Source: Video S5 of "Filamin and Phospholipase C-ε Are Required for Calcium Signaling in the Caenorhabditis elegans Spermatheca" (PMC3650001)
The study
The spermatheca is a contractile myoepithelial tube in the worm gonad that stores sperm; oocytes enter it, are fertilized there and pass to the uterus through the spermatheca-uterine (sp-ut) valve. The authors image calcium in it in living, anesthetized worms of different genotypes.

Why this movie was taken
It shows a first ovulation in a plc-1(rx1) mutant, which lacks the function of PLC-1/phospholipase C-ε, an enzyme that makes the second messenger IP3. The spermatheca expresses the calcium sensor GCaMP3 from the fln-1 promoter (brighter when calcium rises). Wide-field epifluorescence, one focal plane, one panel. Colors are a lookup table chosen to show low intensities; cool colors mean low signal. Oocytes come from the right (distal, ovary side); the proximal side, toward the sp-ut valve and uterus, is left. Field 100 µm × 50 µm. Clock in minutes:seconds, 00:00 to 31:16, starting 30 s before oocyte entry; acquired at 1 frame per second, played 20 times faster than real time.

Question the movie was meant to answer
In this mutant, does the calcium signal in the spermatheca change over time, where and when, and what do the tissue and the oocyte do meanwhile?

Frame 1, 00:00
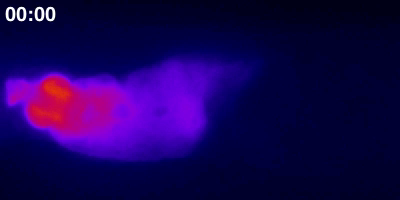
The spermatheca is a tube of about 24 contractile epithelial cells, with a narrow distal neck facing the ovary, a central bag that stores sperm, and the sp-ut valve, a toroidal syncytium, at the proximal exit. In wild type, the ovarian sheath pulls the oocyte in through the neck, stretching the bag. PLC-1 cleaves PIP2 to make IP3, which opens the ITR-1 receptor and releases calcium from the ER. Calcium promotes actomyosin contraction, so the neck closes and the bag pushes the fertilized egg through the valve. Removing PLC-1 asks whether stretch by the oocyte can still evoke calcium signals and coordinated contraction, or whether another source of IP3 or calcium suffices.

Here the tissue is in its pre-entry state, about 30 s before the oocyte arrives: the bag is short and unstretched, tapering into a faint distal neck, and no oocyte-shaped space fills it. GCaMP3 is low through the bag and neck and highest in paired lobes at the proximal end, probably the valve region. Because GCaMP3 reports on a single wavelength, that brightness may reflect more sensor or thicker, folded tissue as much as higher resting calcium; only change over time can separate these. Small dim spots in the bag may be nuclei.

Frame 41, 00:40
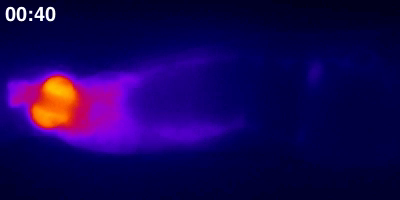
The oocyte has entered the spermatheca, and the bag is stretching around it without an evident calcium rise. Until 00:32 the bag keeps its shape while the tapering neck loses its outline. By 00:40 an unlabelled oocyte fills the distal bag, whose wall shows as thin sheets along its sides. The small GCaMP3 spot that appears by 00:28 and moves distally, with a fainter partner opposite by 00:40, is probably the neck's rim, drawn open over the oocyte by the sheath. The bag's dimming may simply reflect thinner, spread tissue, so it need not mean falling calcium.

The paired proximal lobes, presumably the sp-ut valve, brighten steadily from the first seconds of the recording, by about half before the oocyte has visibly stretched the bag. Because their shape barely changes, this is probably a real calcium rise, though compaction could contribute. The rise is already under way when recording starts, so its true onset and trigger are unseen. If it is calcium, the valve can raise it without PLC-1, perhaps through another phospholipase C or calcium entry. The rise stays local, with no wave into the bag so far.

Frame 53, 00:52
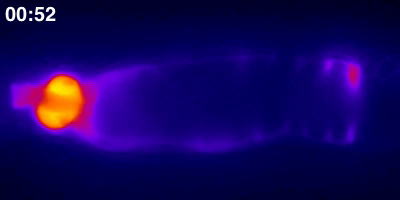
The oocyte now occupies nearly the whole spermatheca, and the distal neck is lighting up. The bag has thinned into a sheath around the unlabelled oocyte, whose leading end has pushed the once thick proximal bag back almost to the valve. The presumed neck rim moves about 9 µm further distally, slowing after 00:48, as expected if the neck is finishing its passage over the oocyte.

From 00:44 to 00:52 the rim's GCaMP3 signal climbs steeply, more on one side, and smaller spots appear just proximal to it. This is probably a calcium rise in distal cells, although tissue gathering or coming into focus could add to it. If it is calcium, stretched neck cells can still respond without PLC-1. The rim's two sides remain about as far apart, so the neck has not visibly constricted.

The valve brightens only modestly further. The bag wall between the two ends stays dim, so no wave joins them.

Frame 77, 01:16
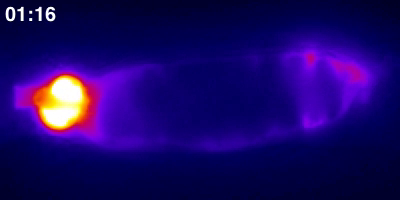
The distal neck is closing behind the oocyte, so closure does not strictly need PLC-1. From about 01:00 the rim's dimmer side swings inward, and by 01:16 the formerly open end, some 14 µm across, has drawn to an off-centre taper. Neck cells probably constrict actively: in other work the Rho kinase LET-502, which drives myosin by a route parallel to PLC-1, controls neck closure (PMC6473838, PMC11518831). Elastic recoil as the sheath lets go could also help. The unlabelled oocyte now appears enclosed, with full sealing uncertain in one focal plane.

GCaMP3 brightening also extends proximally from the rim. A faint pair of spots about 12 µm inside the distal end strengthens from 01:04 and becomes a band across the tube, probably a ring of distal cells around the oocyte. A local calcium rise driving actomyosin contraction would fit, but contracting cells also thicken and concentrate sensor, and the rim's broadening by 01:16 suggests tissue gathering.

The valve keeps brightening until its lobes reach the top of the display scale at about 01:08, so further rises there may be hidden. The central bag stays dim and stretched, with no wave crossing it and no sign of the egg being expelled.

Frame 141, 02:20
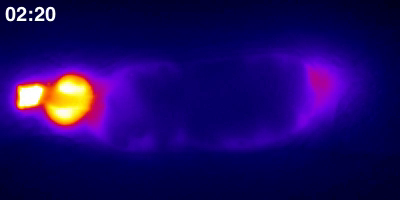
The neck cells finish drawing in behind the oocyte and form a distal cap. Between 01:16 and 01:48 the ring and the rim merge into one crescent, and the oocyte's trailing end is pushed roughly 8–9 µm proximally and blunted. This fits actomyosin shortening of the distal wall and strengthens the case that closure can proceed without PLC-1. GCaMP3 in the cap peaks around 02:04 and dims by 02:20 while the cap stays compact, so some of its signal was probably calcium rather than gathered tissue alone. A calcium-insensitive GFP recording from the same study brightens much less here as the neck gathers.

At the exit, a small compartment just proximal to the valve lobes brightens abruptly between 01:28 and 01:36 and saturates. It is probably the syncytial core that plugs the valve until the first ovulation pushes it out (PMC6473838); in the study's wild-type movie the matching body lights up just after the lobes and is later displaced ahead of the egg. The lobes saturate together, then fall by 02:20. These staggered courses suggest separately regulated calcium.

The oocyte's leading end does not advance into the valve. The central bag remains dim, with no wave linking its ends to drive expulsion.

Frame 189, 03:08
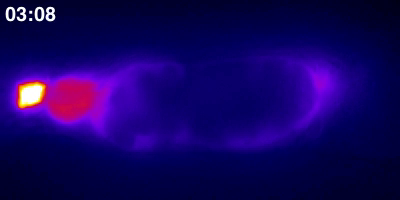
The valve lobes are clearing their calcium while the bag still holds the oocyte without expelling it. GCaMP3 in the lobes falls smoothly, fastest before about 02:44, while their outline barely changes. That strengthens the reading of a true calcium transient rather than tissue compaction. Bleaching is unlikely, because the bag does not fade in parallel. The decay lasts tens of seconds, far slower than the sensor's own off-rate, so it probably reflects a dwindling calcium source along with pumping back into the ER (SERCA) and out of the cell. The small compartment next to the lobes stays at the display ceiling, but its saturated core is already shrinking, by roughly a fifth over these 48 s. It is probably starting to clear too, much more slowly, which supports separate control.

At the distal end, the cap dims with small fluctuations and thins, and the oocyte's trailing end rounds out by roughly 2 µm. The distal wall is probably relaxing slightly, with the neck still drawn in. The central bag stays dim, and the oocyte's leading end does not advance. Local signals at the two ends have therefore not recruited the bag.

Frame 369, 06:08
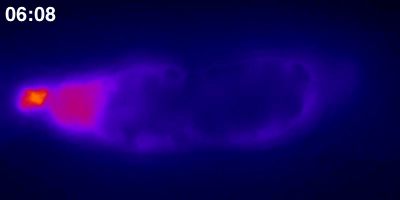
The distal cells fire a series of further, weaker pulses and then go quiet, while the bag still does not expel the oocyte. GCaMP3 in the cap rises to a peak near 03:36, dips by 03:52, peaks again higher near 04:04, collapses by 04:24, and gives one small rise near 04:48. The oocyte's trailing end flattens by roughly 1 µm as the first of these builds, then rounds out again. Repeated calcium rises driving brief distal contractions fit best, though gathered or defocused tissue could add signal. Without PLC-1, then, distal cells can probably signal repeatedly, at intervals of roughly half a minute, but not pass the signal to the central bag. By 06:08 faint tissue extends distally beyond the cap, perhaps the neck relaxing.

At the exit, the small compartment's saturated core keeps shrinking and is gone by about 05:24; the compartment then dims, clearing calcium minutes after the lobes did. The lobes hold a nearly level plateau, dipping slightly near the end, and change from round to a wedge broadening toward the bag, so tissue rearrangement may now contribute to their signal. The oocyte's leading end still does not enter the valve.

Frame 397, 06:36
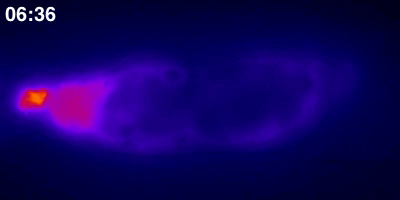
The spermatheca is quiescent, holding the enclosed oocyte with no new calcium pulse and no expulsion. GCaMP3 in both valve regions stays almost level over these 28 s. The small proximal compartment, which had been clearing calcium, has therefore slowed to a near plateau, still well above the bag. Calcium entry or release there may now roughly balance removal, although dense sensor or folded tissue could also keep it bright.

At the distal end, the thin wall around the oocyte's trailing end fades slightly and loses its crisp inner edge, while the oocyte moves by no more than about 1 µm. The wall may be relaxing further after its second pulse, but a slight tilt out of the focal plane would look the same. The central bag remains dim and stretched. Continued filling by the oocyte has thus not been enough to trigger a bag-wide calcium response in this mutant so far.

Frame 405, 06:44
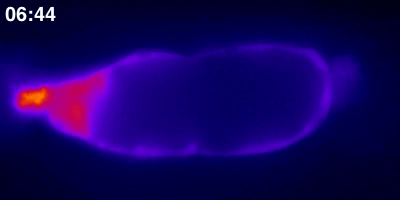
The spermatheca is probably still quiescent, holding the oocyte. The whole wall sharpens by 06:40 and the outline then seems to grow by about 4 µm in both length and width within 8 s, which points to the focal plane moving toward the oocyte's middle rather than to swelling, and the modest GCaMP3 gain in wall and valve lobes cannot be read as a calcium rise. The distal wall's fading and blurring at 06:36, which I offered as possible relaxation, was therefore more likely defocus.

This plane shows the tissue more clearly. A thin, continuous wall rounds the oocyte's trailing end, with faint tissue beyond it that is probably the closed neck, supporting full enclosure. The valve lobes form a wedge with a concave face toward the bag, probably moulded by the oocyte, which has not entered the exit. Shallow opposing notches mid-bag may be a slight girdle or a cell boundary; they show no local GCaMP3 pulse.

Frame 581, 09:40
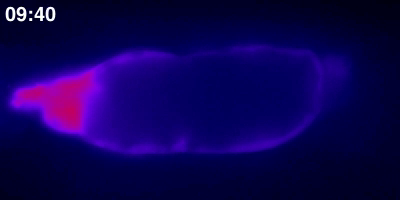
The proximal valve compartment clears most of its remaining calcium, while the bag still holds the oocyte without contracting. GCaMP3 there falls in steps, mostly between about 07:28 and 08:16, until it roughly matches the neighbouring lobes by 09:12. The lobes lose far less, so bleaching or a focal shift is unlikely to explain the fall. The near plateau I described at 06:36 was therefore only a pause, or was masked by focus, and not a lasting balance of calcium entry and removal. The shared level left behind may be mostly sensor in thick, folded valve tissue, perhaps with some raised calcium.

The distal wall dims gradually and the oocyte's trailing end squares off slightly, with no calcium pulse to suggest active contraction. Valve, mid-bag notches and distal end all shift proximally by about 2 µm, so the spermatheca is moving as a whole and the oocyte is not advancing into the exit. About nine minutes after entry, its continued presence has still not evoked a bag-wide wave.

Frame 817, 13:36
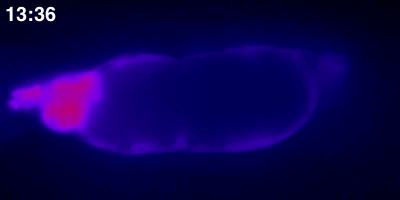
The spermatheca stays quiescent, holding the oocyte while GCaMP3 drifts slowly down with no new pulse at either end. The proximal valve compartment dims more than the lobes and turns patchy, so it is probably still giving up its last raised calcium. The lobes and bag wall also fade slightly, and here bleaching could contribute, since the loss is slow and shared.

The oocyte's squared trailing end becomes rounder, mostly after about 11:36, with one corner drawing away from the outer wall and the end shifting proximally by roughly 1 µm. By 12:56 a small dark gap also appears at the bag's shoulder beside the valve. With no calcium rise in the distal wall, active squeezing is unlikely. The enclosed cell is perhaps rounding up, or stiffening as an eggshell forms if it has been fertilized, though a small focal shift could mimic this. The valve's outline barely changes, and the oocyte still does not enter it.

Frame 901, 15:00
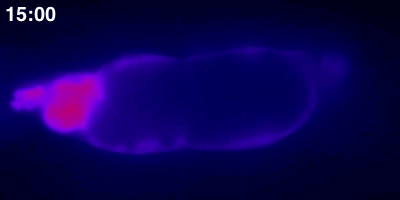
The spermatheca remains quiescent with the oocyte still inside, now about 14 minutes after entry began. GCaMP3 holds nearly level in the valve lobes and the patchy proximal compartment, so the slow loss there has almost stopped. What remains is probably baseline sensor in thick, folded tissue, though a steady, modestly raised calcium level cannot be excluded. The distal wall and the presumed closed neck show no third pulse, and the valve does not open around the oocyte's leading end.

The only local change is in the proximal bag wall on one side, which becomes more scalloped between the valve and the mid-bag notch, with small bumps facing the oocyte. Without a clear calcium rise, these are more likely cell bodies or slack folds beside a rounding oocyte than contraction, and a slight focal shift could also reveal them. Prolonged filling without PLC-1 still brings neither a bag-wide wave nor expulsion.

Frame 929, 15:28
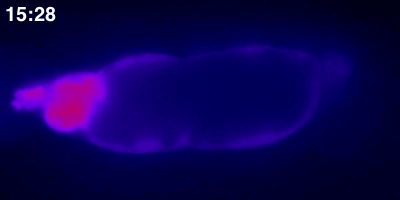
The spermatheca stays quiescent and keeps holding the oocyte. GCaMP3 in the valve lobes and proximal compartment remains level, no pulse appears in the distal wall or presumed neck, and the oocyte's leading end does not enter the exit.

The oocyte's trailing end does change outline, squaring off between about 15:12 and 15:24 and moving distally by roughly 1 µm, with the wall's corner next to the neck now closely lining it. Around 15:04 the whole spermatheca shifts and its distal half looks about 2 µm narrower, then recovers within 4 s without a calcium change. That is too brief and global for a local contraction, and suggests the worm moved or tilted through the focal plane. Tilt, or slack distal wall settling, probably explains the squaring too.

Because the end squares again so readily, the rounding I linked at 13:36 to a stiffening oocyte or eggshell is weaker evidence than I suggested. The wall bumps also blur, so they need not reflect contraction.

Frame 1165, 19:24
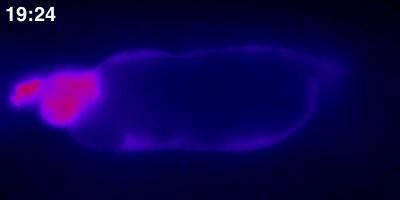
The bag still holds the oocyte, and its proximal wall bulges beside the valve while the valve itself stays closed. From about 16:48 the shoulder on one side creeps proximally along the flank of the valve lobes, and most of the change comes between 18:36 and 19:04, reaching about 2 µm relative to the valve. The wall there becomes very thin and dim, ending abruptly at a brighter patch that is probably a thicker cell body or fold. With no calcium pulse in the bag, this may be passive stretching as the oocyte or fluid presses into a compliant pocket beside a closed exit. The organ also shifts and comes back into sharper focus during this step, so rotation of the tissue could expose the same outline. The lobes' bag-facing side slants as the pocket forms, with little change in GCaMP3.

The small proximal compartment, steady until about 19:04, brightens modestly by 19:24 while the lobes stay level, probably a fresh local calcium rise. Around it, diffuse signal flashes for a few seconds at 18:32 and 19:08, perhaps brief calcium rises or movement in out-of-focus tissue toward the uterus. The distal wall and presumed neck stay quiet.

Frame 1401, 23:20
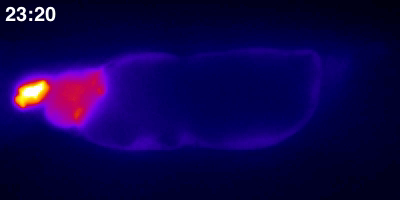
The proximal valve compartment fires a second, sustained calcium rise, confirming that its modest brightening by 19:24 was the start of a real signal. GCaMP3 there climbs slowly, then jumps to the top of the display scale between 19:36 and 19:44 and stays there, while the adjoining lobes barely change, so refocusing cannot explain it. Some IP3 or calcium source other than PLC-1 can evidently still reactivate this region about 19 minutes after entry.

The lobes follow slowly, brightening mainly from about 22:00 to 23:20, most at small spots on their bag-facing side. The order is the reverse of the first response, when the lobes led. Calcium or tension may spread from the compartment, but the lobes' edge also thickens toward the bag, so tissue gathering could contribute. Brief diffuse flashes recur around the compartment, probably in out-of-focus tissue toward the uterus, though movement could also produce them.

The valve does not open. The pocket beside it recedes by roughly 2 µm relative to the valve, most of it by 22:00, and the oocyte's trailing end squares into one distal corner. The bag stays dim, so valve signaling has not triggered expulsion.

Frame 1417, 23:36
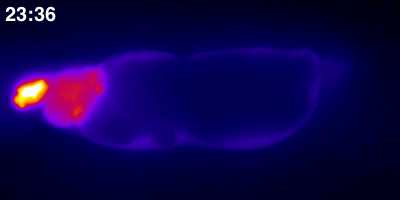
The spermatheca holds steady, with the valve's second calcium response at a plateau and the oocyte still retained. GCaMP3 in the small proximal compartment remains at the display ceiling, while the lobes and their bag-facing spots stay almost level, so the lobes' slow rise before 23:20 has paused or is too gradual to detect over 16 s. A signal lasting this long probably needs continued release or entry of calcium to offset pumping, although the ceiling hides smaller changes in the compartment.

The lobes do not part around the oocyte, and no signal spreads from them into the bag wall. The oocyte's squared distal corner softens slightly around 23:28 without a calcium pulse in the adjoining wall or presumed neck. Because the organ also drifts proximally by about 0.5 µm, a slight tilt or passive settling explains this better than contraction. Strong calcium at the valve therefore remains uncoupled from any visible bag response.

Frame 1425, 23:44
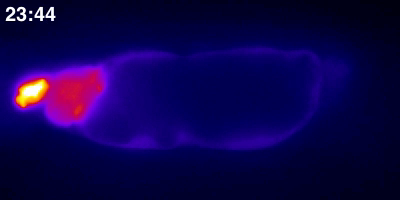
The spermatheca does not visibly change state over these 8 s: the valve's second calcium response stays at its plateau and the bag keeps holding the oocyte. GCaMP3 remains at the display ceiling in the proximal compartment and nearly level in the lobes and their bag-facing spots. The distal wall and presumed neck show no pulse.

Around 23:40 the valve, bag and oocyte move sideways together by roughly 1.5 µm, then return within 4 s. Because they keep their relative positions and shape, this is probably a small movement of the worm's body, or of neighbouring tissue, rather than contraction of the spermatheca. No calcium rise follows in the bag within these few seconds. The organ ends about 0.5 µm more distal, undoing the proximal drift seen by 23:36, so that drift was probably body movement too and not progress toward expulsion.

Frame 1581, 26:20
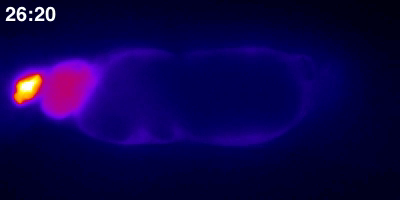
The valve lobes are clearing their second calcium rise while the proximal compartment stays active and the oocyte is still retained. GCaMP3 in the lobes falls steadily, and their bag-facing spots fade by about 25:30. The compartment remains near the display ceiling, but its saturated core shrinks to about half by 26:20, so it too has probably begun a slow decline. As in the first response, the lobes recover first, which supports separate control of calcium. The lobes' bag-facing tip also retracts by 1–2 µm and rounds off, so relaxing or shifting tissue, or slight defocus, may account for part of the dimming.

At the distal end, the oocyte's trailing edge withdraws proximally by about 2–3 µm beyond the organ's own 1 µm shift. The wall there becomes irregular from about 25:04, and a small dark pocket is left in the corner by 25:52. Without a calcium pulse, this is probably the oocyte rounding or repositioning inside slack tissue rather than active squeezing. The valve does not open, and no wave crosses the bag.

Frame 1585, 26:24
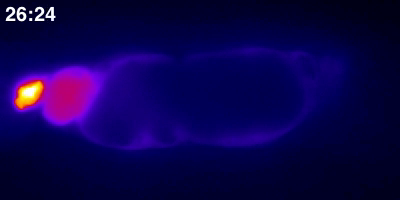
The spermatheca does not change its calcium state over these 4 s, but its proximal half swings sideways. The valve and the proximal bag wall on both sides shift together by about 1.5 µm, while the distal bag barely moves sideways, so the organ bends slightly at the mid-bag notches. GCaMP3 stays near the display ceiling in the proximal compartment and level in the lobes, and the bag wall shows no pulse. Because both walls move in parallel without narrowing around the oocyte, body movement or a tug from neighbouring tissue, such as the uterus, is more likely than bag contraction.

At the distal end, the small dark pocket gains a clearer rim and the presumed closed neck beyond it becomes more distinct. A slight tilt bringing this tissue into focus explains that better than a calcium rise. The oocyte's leading end still does not enter the valve.

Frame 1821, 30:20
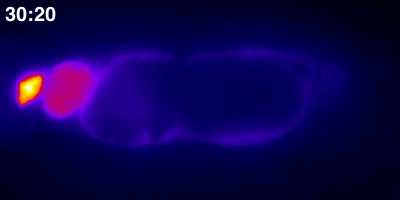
The proximal valve compartment is slowly giving up its second calcium rise, while the bag still retains the oocyte almost 30 minutes after entry. GCaMP3 there drops gradually: the saturated core vanishes by about 29:40 and the outline tightens by 30:20. Because the lobes stay almost level, bleaching or defocus is unlikely to explain all of the loss. The compartment held part of itself at the display ceiling for about 10 minutes, against about 4 the first time, so a PLC-1-independent calcium source is probably still nearly matching removal. Whether this tone helps hold the exit shut is a guess.

In the proximal bag, the dark gaps between the wall bumps soften and a faint, broad band crosses the oocyte. It stays in place, so it is more likely wall above or below the focal plane than a calcium wave. The dark distal pocket comes and goes in clarity, so it may be a space beside the oocyte in slack tissue that drifts in and out of focus. The valve swings sideways by about 1.5 µm as the distal wall shifts the other way, consistent with slow tilting and not expulsion.

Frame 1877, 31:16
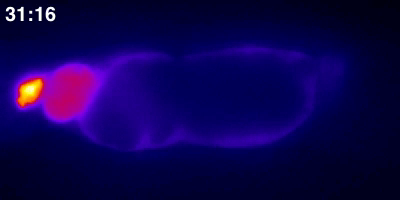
The spermatheca ends the recording still holding the oocyte, nearly 31 minutes after entry began. The proximal valve compartment sustains its second calcium response into a twelfth minute: GCaMP3 there is almost level, so its slow clearance has nearly paused. The lobes stay on their lower plateau.

In the last few seconds the compartment's outline turns ragged, the lobes broaden slightly, and the oocyte's trailing edge lies about 1.5 µm further distally. The dark distal pocket disappears and the band across the proximal oocyte fades. Such sudden changes along the whole organ, without a calcium pulse, suggest tilt or focal shift rather than contraction.

Over this recording, distal cells and valve signal locally and the neck closes without PLC-1, yet no bag-wide wave or expulsion follows. PLC-1 is probably needed to turn stretch into coordinated bag calcium release. In other work, depleting PLC-1 leaves nearly every spermatheca occupied by an embryo (PMC11518831, PMC12645292), so retention is not peculiar to this worm.

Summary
The spermatheca is a contractile tube that must admit an oocyte, close behind it and push it through the sp-ut valve. PLC-1 makes IP3, which releases ER calcium to drive actomyosin contraction. Without PLC-1, the presumed valve lobes brighten from the start of the recording. The oocyte fills the bag by 00:52, stretching its wall into a thin sheath. Distal GCaMP3 rises from 00:44 as the neck draws in, forms a cap by 01:48, peaks near 02:04 and fades. Weaker distal pulses peak near 03:36, 04:04 and 04:48. The small proximal compartment, probably the valve's core plug, saturates by 01:36, leaves the display ceiling by 05:24 and clears over minutes; the lobes decline sooner. After a long quiet period, in which a thin wall pocket bulges beside the closed exit (mostly 18:36–19:04), the compartment brightens again from about 19:08, saturates by 19:44 and stays bright to the end. The lobes brighten later and clear by 26:20. The bag stays dim and retains the oocyte through 31:16.

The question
Yes: GCaMP3 changes over time, but locally. Distal cells signal early and repeatedly (00:44–02:20, then weaker pulses at 03:20–05:00), and the presumed valve early and late (00:00–09:40, from about 19:08). The neck draws in by 01:48, yet no wave crosses the bag, the valve does not visibly open and the oocyte stays inside; compare 03:08, 13:36, 23:36 and 31:16. In the study's wild-type movie the valve lobes also pulse first, but distal transients then recur and reach the proximal bag, the whole bag brightens strongly, and the egg leaves by 10 minutes. So what is missing here is spread and coordination, not every signal. Published PLC-1 depletion likewise leaves nearly all spermathecae occupied (PMC11518831, PMC12645292). This movie remains one worm; a single-wavelength sensor, one focal plane, display saturation and thin wall leave small bag signals and the amplitude of bright ones uncertain.

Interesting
1. The proximal compartment and lobes behave as separate calcium domains: the lobes lead first, the compartment second, and it stays bright for about twelve minutes. The lobes-then-compartment order also occurs in the wild-type movie, where the compartment is later displaced ahead of the egg, as expected of the core cells that plug the valve until the first ovulation (PMC6473838). Separate dynamics are fairly certain; the core identity is probable, and any role in holding the exit shut is a guess. Valve-core markers, a ratiometric sensor and itr-1 or plc-3 knockdown in plc-1 mutants could test this.

2. Distal cells pulse several times; the first rise accompanies neck closure and a later one a slight flattening of the oocyte's trailing end, suggesting local contraction without PLC-1, perhaps helped by the parallel Rho pathway. Confidence is moderate, as gathered tissue could add signal. Volumetric imaging of calcium with a calcium-insensitive reference, labelled myosin and let-502 knockdown would separate these.

3. The lobes brighten before the bag visibly stretches, so something other than bag stretch, perhaps sheath pulling or a signal from the oocyte or sperm, may trigger them. In the wild-type movie they stay level until the oocyte fills the bag, then saturate within seconds, and recover faster. Confidence is low to moderate, since timing comes from one animal of each genotype and the onset here precedes the recording. Longer pre-entry recordings, sheath-contraction imaging and sperm-deficient worms would test it.

